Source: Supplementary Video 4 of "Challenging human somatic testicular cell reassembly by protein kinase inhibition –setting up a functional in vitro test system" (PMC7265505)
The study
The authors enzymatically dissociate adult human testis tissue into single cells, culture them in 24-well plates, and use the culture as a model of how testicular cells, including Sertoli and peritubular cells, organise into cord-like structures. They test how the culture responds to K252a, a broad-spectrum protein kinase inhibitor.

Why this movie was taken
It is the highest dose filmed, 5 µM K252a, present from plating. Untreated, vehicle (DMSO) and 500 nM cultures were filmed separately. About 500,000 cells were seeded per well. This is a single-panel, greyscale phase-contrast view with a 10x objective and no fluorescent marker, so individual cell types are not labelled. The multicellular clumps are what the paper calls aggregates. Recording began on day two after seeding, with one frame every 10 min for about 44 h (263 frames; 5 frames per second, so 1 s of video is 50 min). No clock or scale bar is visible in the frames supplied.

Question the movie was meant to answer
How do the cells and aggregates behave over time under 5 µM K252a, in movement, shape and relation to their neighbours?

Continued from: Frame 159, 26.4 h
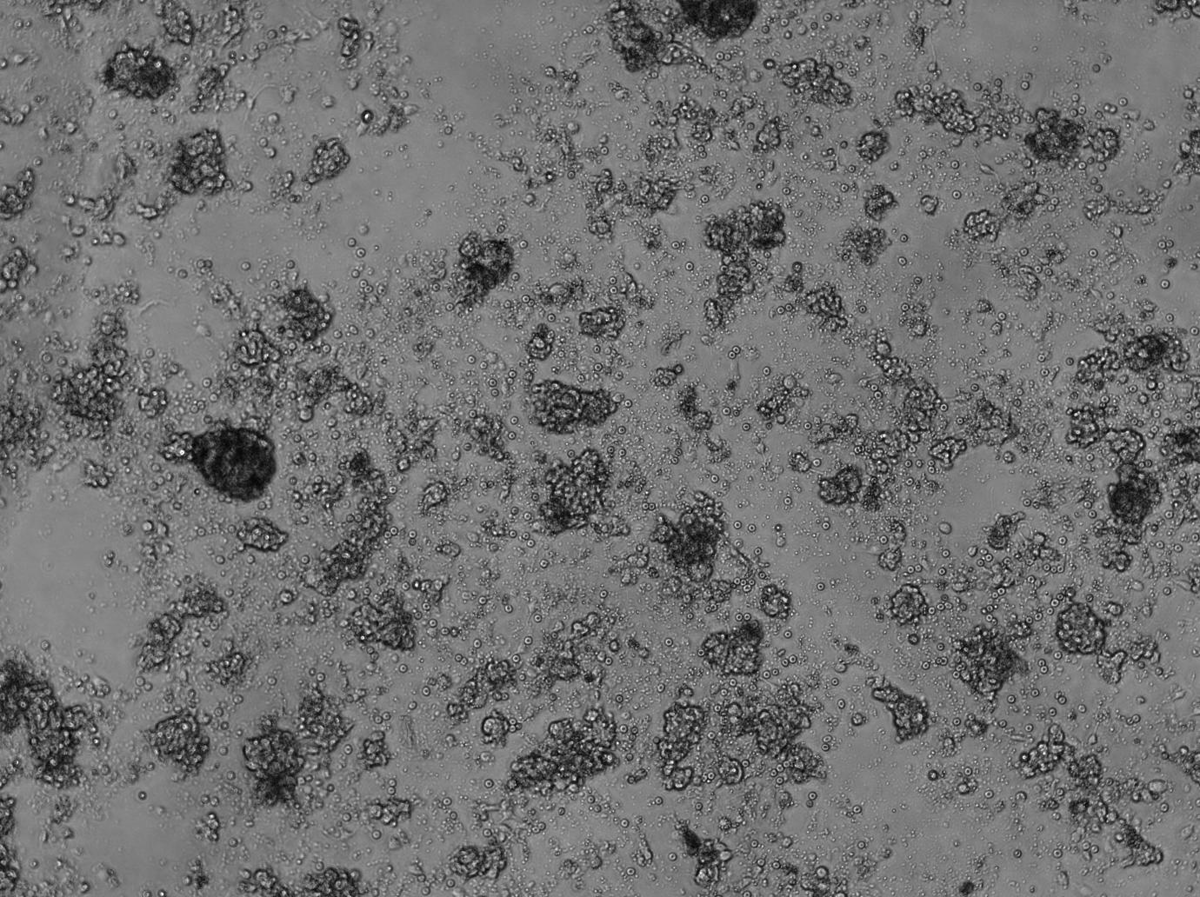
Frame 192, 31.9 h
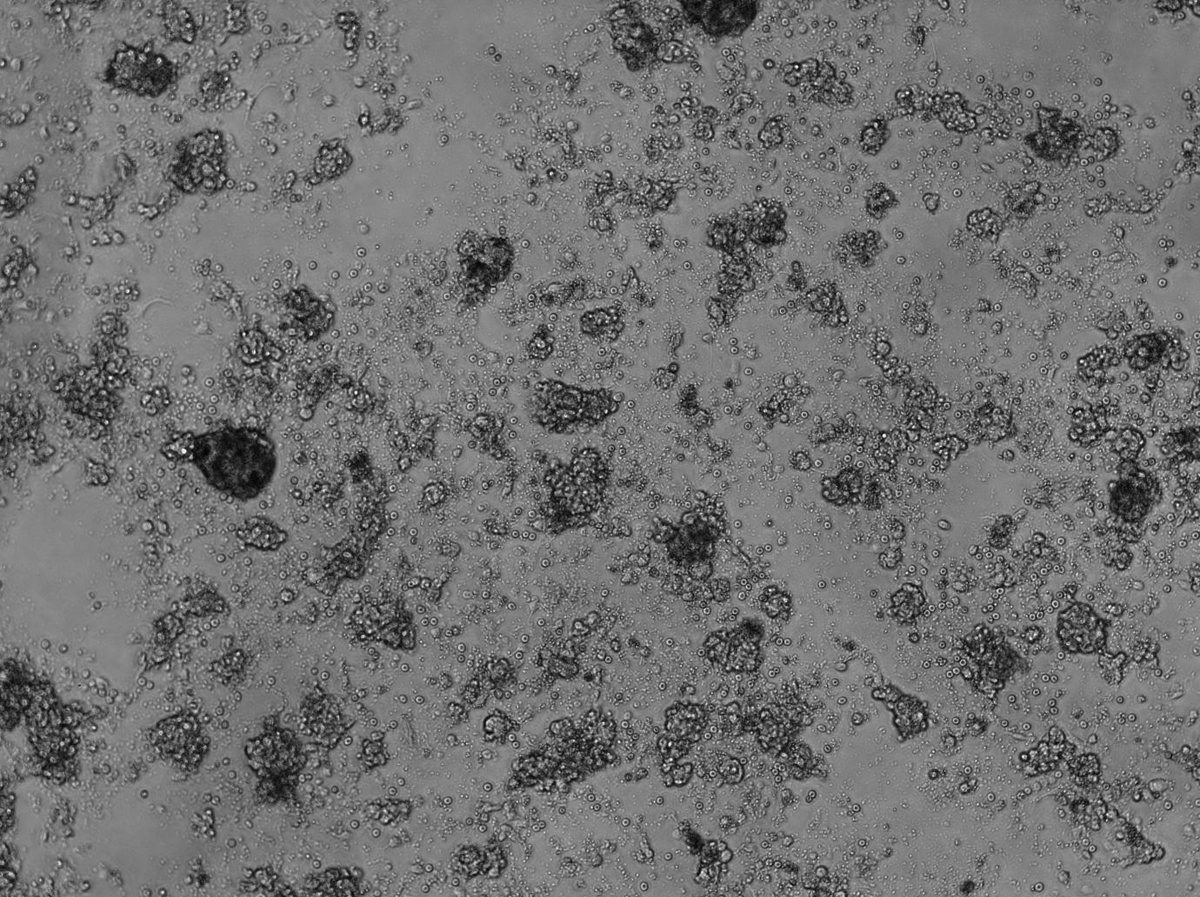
A small, separate aggregate now joins a neighbour. Near the top of the culture, a compact round aggregate beside a beaded row of cells becomes oval toward that row, and by about 28 h small cells bridge the gap at its tip. The oval shape and the bridge then last to 31.9 h. A loose round body arrives at the gap just before, so chance capture of a cell may have completed the link, but the aggregate's elongation toward its neighbour suggests that the contact also bears tension.

Elsewhere the changes are slighter. The large dense aggregate keeps the teardrop shape it has been acquiring since the first hours, tapering to the small cluster at its side. The curved aggregate beside it becomes a somewhat slimmer strand with a dark knob of cells at its tip; it resembles a short cord but arises by thinning of an existing group, not by recruiting neighbours. The formerly spherical aggregate gains a slight corner where small cells touch its edge.

The dark pair still shows a shallow notch, but its lobes stay in contact. More distant aggregates do not converge, consistent with tension that acts locally under K252a without driving wider reassembly.

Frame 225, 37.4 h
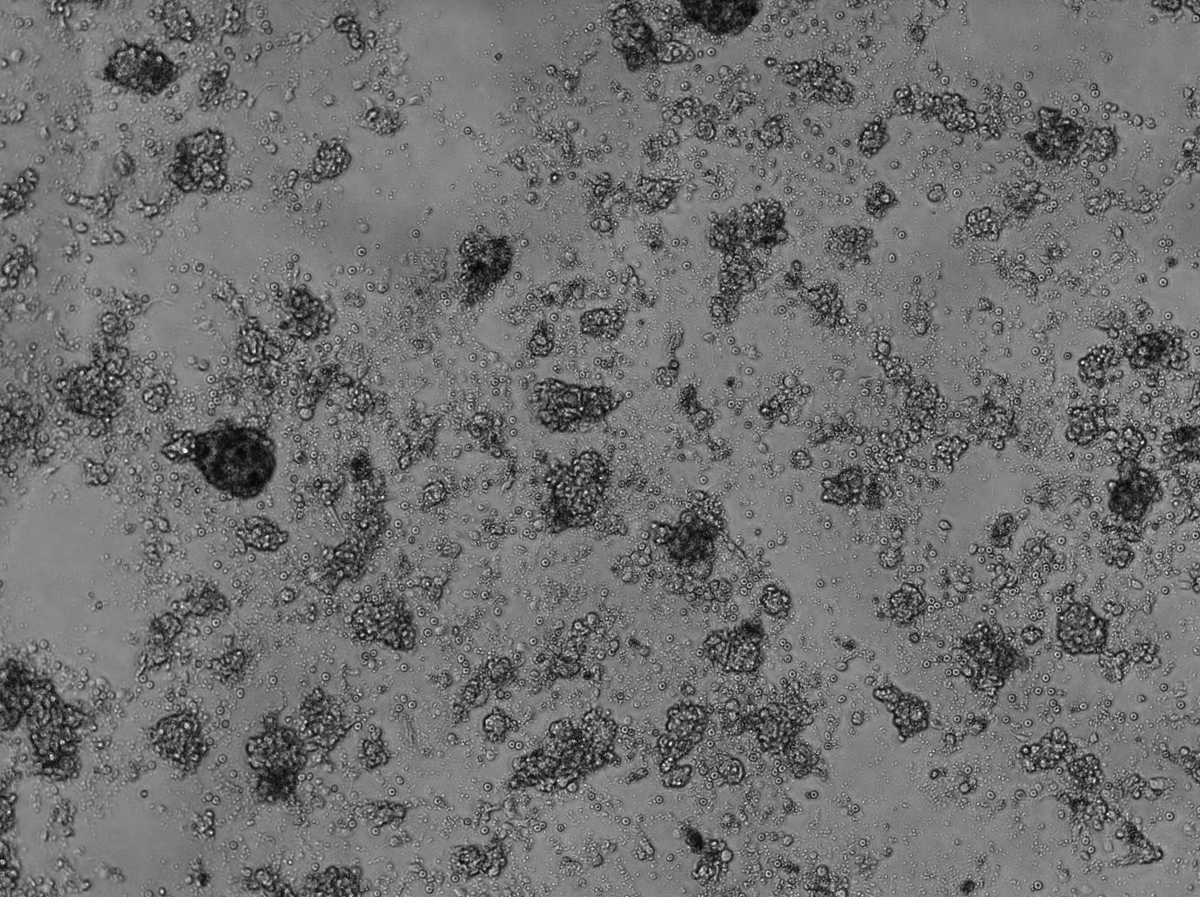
Some cells remain able to extend. A small group of cells beside the curved strand pushes out a straight, thin process toward the strand, lengthening it from about two to about four small-cell diameters over these hours. This is slow for a protrusion, and nothing is pulled toward it, so K252a may leave actin-driven extension partly working while adhesion or traction at the tip stays weak. The fine curved process in the clear area becomes fainter but is still there, and the short file of small cells above the loose group near the dense aggregate keeps its length.

Individual clusters also hold or sharpen their pulled shapes. The formerly spherical aggregate becomes more angular, with flattened sides, and the loose group near the lower corner has a straighter, sharper edge. Such outlines suggest cortical tension pulling between fixed adhesions, although uneven shrinkage remains possible. The large dense aggregate keeps its teardrop shape and contact with the small cluster, and the bridge between the small oval aggregate and its neighbouring row holds, so these links are stable rather than transient.

None of the extensions draws separated aggregates together, and no cord network forms.

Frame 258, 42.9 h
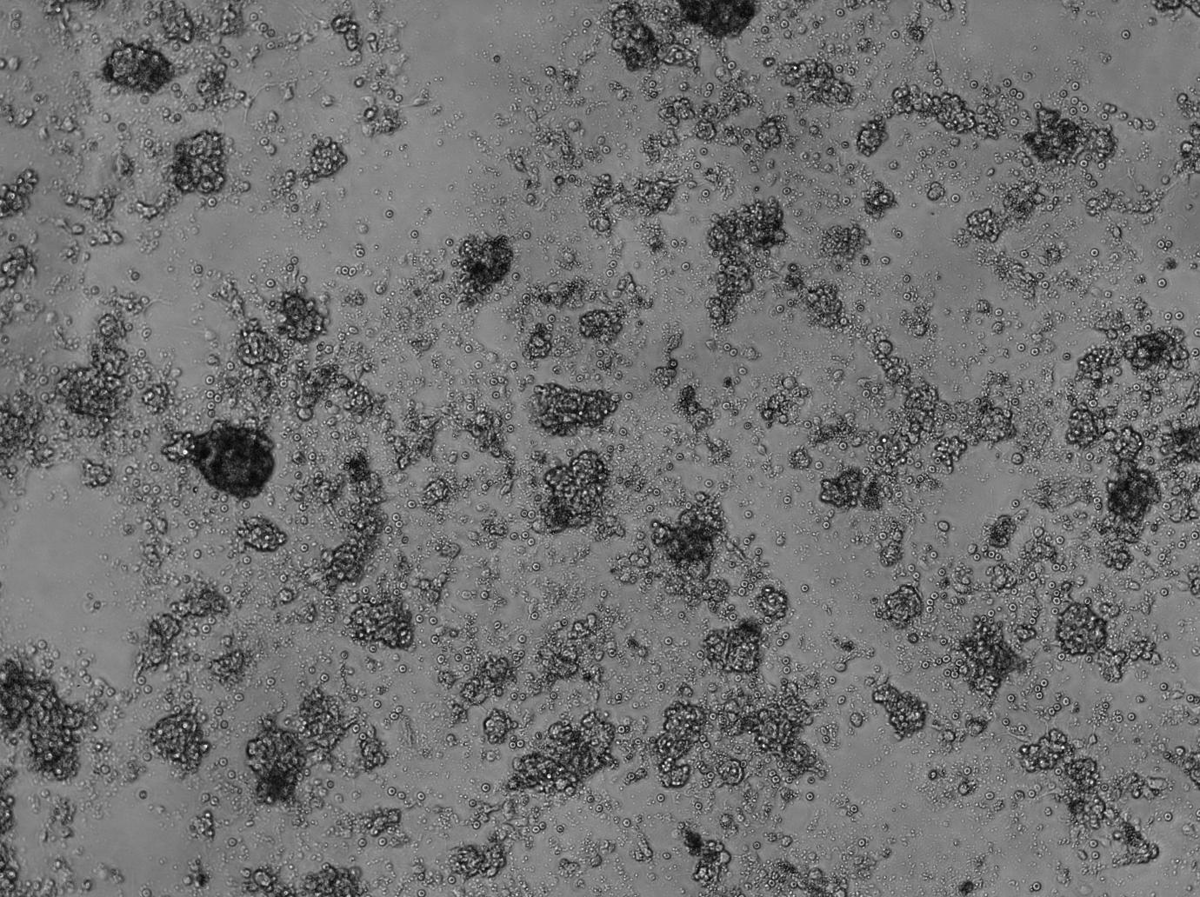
Most of the shapes and contacts already formed are simply held, so the culture looks close to a standstill. The large dense aggregate keeps its contact with the small cluster, the strand on the flank of the ragged aggregate stays straight, the process between the wedge-shaped and tailed aggregates remains, and the loose group near the lower corner keeps its triangular form with a straight edge. Adhesions at these points therefore last for many hours. The formerly spherical aggregate softens some of its flattened sides, which could mean that a few weaker attachments release, while the aggregate below the wedge-shaped one becomes more lobed as a notch deepens in its outline.

One isolated, flat cell in the clear area of the close-up now carries a long, fine process reaching across the open substrate. A single cell can therefore still polarise and extend under 5 µM K252a, though its body scarcely moves.

After almost 43 h there is no cord network, and aggregates more than a few cells apart remain so. Cells cohere, reshape locally and occasionally extend, but traction probably stays too weak, or is shared by too few cells, for wider reassembly.

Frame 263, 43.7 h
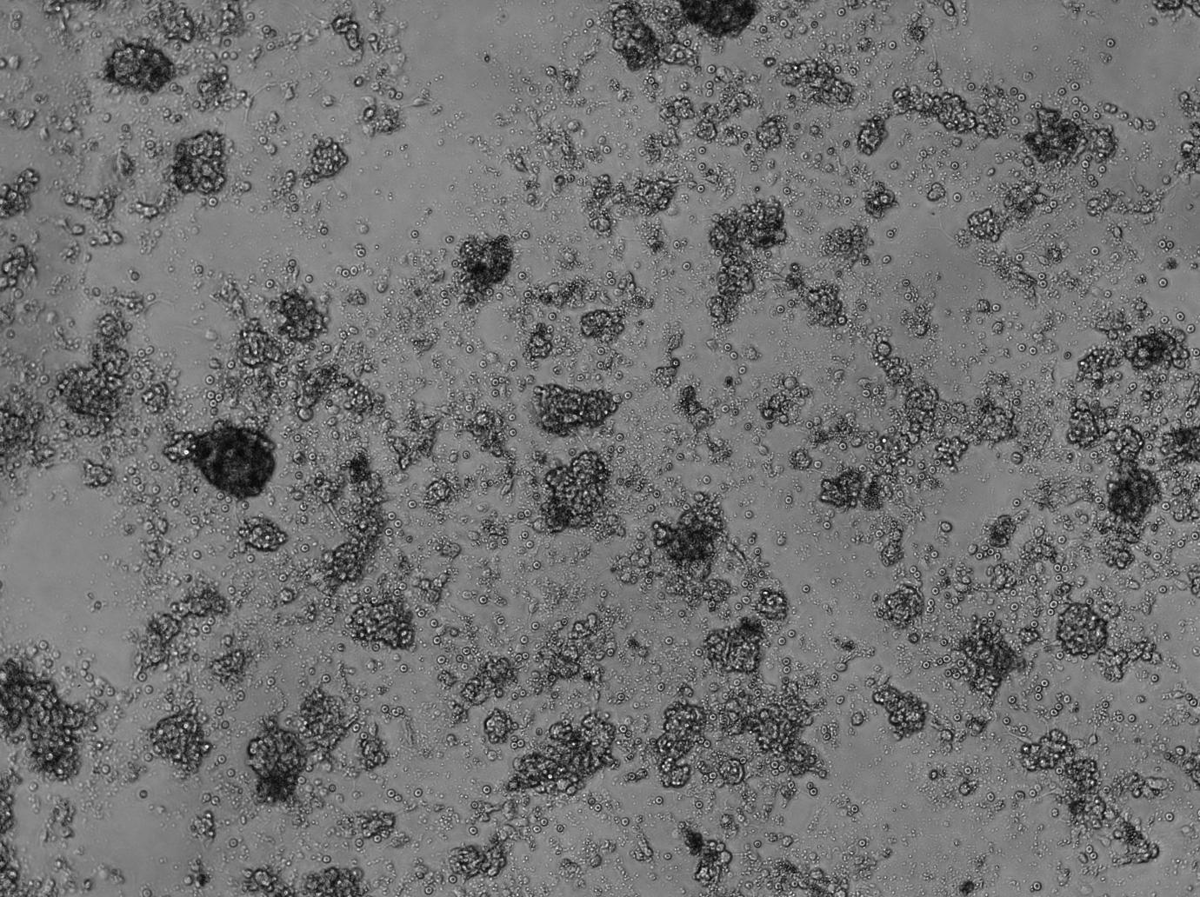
The aggregates do not visibly reorganise over these last 50 minutes. The large dense aggregate keeps its teardrop shape and the small cluster at its side, the curved strand keeps its bend, and the L-shaped aggregate in the close-up neither straightens nor closes its angle. The straight process between the wedge-shaped and tailed aggregates also stays in place, without shortening. Only small loose particles shift, most likely by drifting.

The close-up also shows a beaded file of mostly round cells running between two loose groups. It neither tautens, shortens nor draws its ends together, so it looks like cells in contact rather than a contractile cable.

The film thus ends with cohesive, locally reshaped aggregates, a few of them linked to close neighbours but most still separate. Adhesion and some cortical tension probably persist under 5 µM K252a, while migration and long-range traction appear weak. Phase contrast cannot separate kinase inhibition from toxicity or declining viability; that needs viability assays.

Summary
Dissociated human testicular cells can rebuild tissue by adhering, compacting and, through spreading, migration and traction, drawing clusters into cords. Under 5 µM K252a the first two steps proceed slowly and the rest barely advances. At 0 h most aggregates are loose and knobbly. By 8.3 h the aggregate below the wedge-shaped one has taken its protruding round lobe into a smoother outline, and the large dense aggregate has begun to taper toward the small cluster at its side. By 20.8 h the hook-shaped cluster is an angular wedge, the smaller lobe of a dark pair has met the larger, and a straight strand has joined the flank of the ragged aggregate. At about 28 h a small round aggregate becomes oval and linked to a neighbouring row of cells. By 43.7 h the dense aggregate is a teardrop with about 14% less outline area up to 40 h. Residual actomyosin tension probably drives this, although shrinkage of failing cells could contribute. Most aggregates have shifted by only about one small-cell diameter, and the larger clearings remain open.

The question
Aggregates stay largely stationary, become more compact and change shape over many hours. They keep existing contacts and near neighbours sometimes join, but distant aggregates do not converge and no cord network forms. A few cells do extend thin processes, so protrusion is rare rather than absent. The companion films set the scale. After 16 h the cell pattern still resembles itself closely at 5 µM (correlation 0.75), less at 500 nM (0.43), little in vehicle (0.27) and hardly at all untreated (0.09). In the untreated film large aggregates merge amid spreading elongated cells, in vehicle such cells radiate between aggregates, and at 500 nM they spread from aggregates into the clearings. The stillness here therefore goes with the highest dose, although there is one film per condition and aggregate sizes differ. Phase contrast separates neither kinase inhibition from toxicity nor one cell type from another, and days zero to two were not filmed.

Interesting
1. A straight process joins the wedge-shaped and tailed aggregates from about 15 h to the end, yet the gap of about three small-cell diameters does not close. Cells may extend and attach but fail to contract. I am sure of the strand and unsure of its tension. Live F-actin and phospho-myosin imaging, with laser cutting of the strand, would test it.

2. The dark pair closes a short gap by about 20 h, and the small round aggregate links to its neighbour at about 28 h, while wider gaps persist. Pulling may reach only a few cells, perhaps through bridging cells. I am sure that these contacts form, but drift, captured loose cells or collapse of intervening cells could explain them. Tracking gap closure against starting distance across doses, with a ROCK or myosin inhibitor added, would test it.

3. The large dense aggregate narrows toward its small neighbour, mostly in the first 20 h, and keeps that form. The contact may be a tension-bearing junction, or the aggregate may be shrinking around a fixed point. I am sure of the shape and unsure of the force. Measuring recoil after cutting the contact, then staining for SOX9, ACTA2 and cleaved caspase-3, would distinguish these.

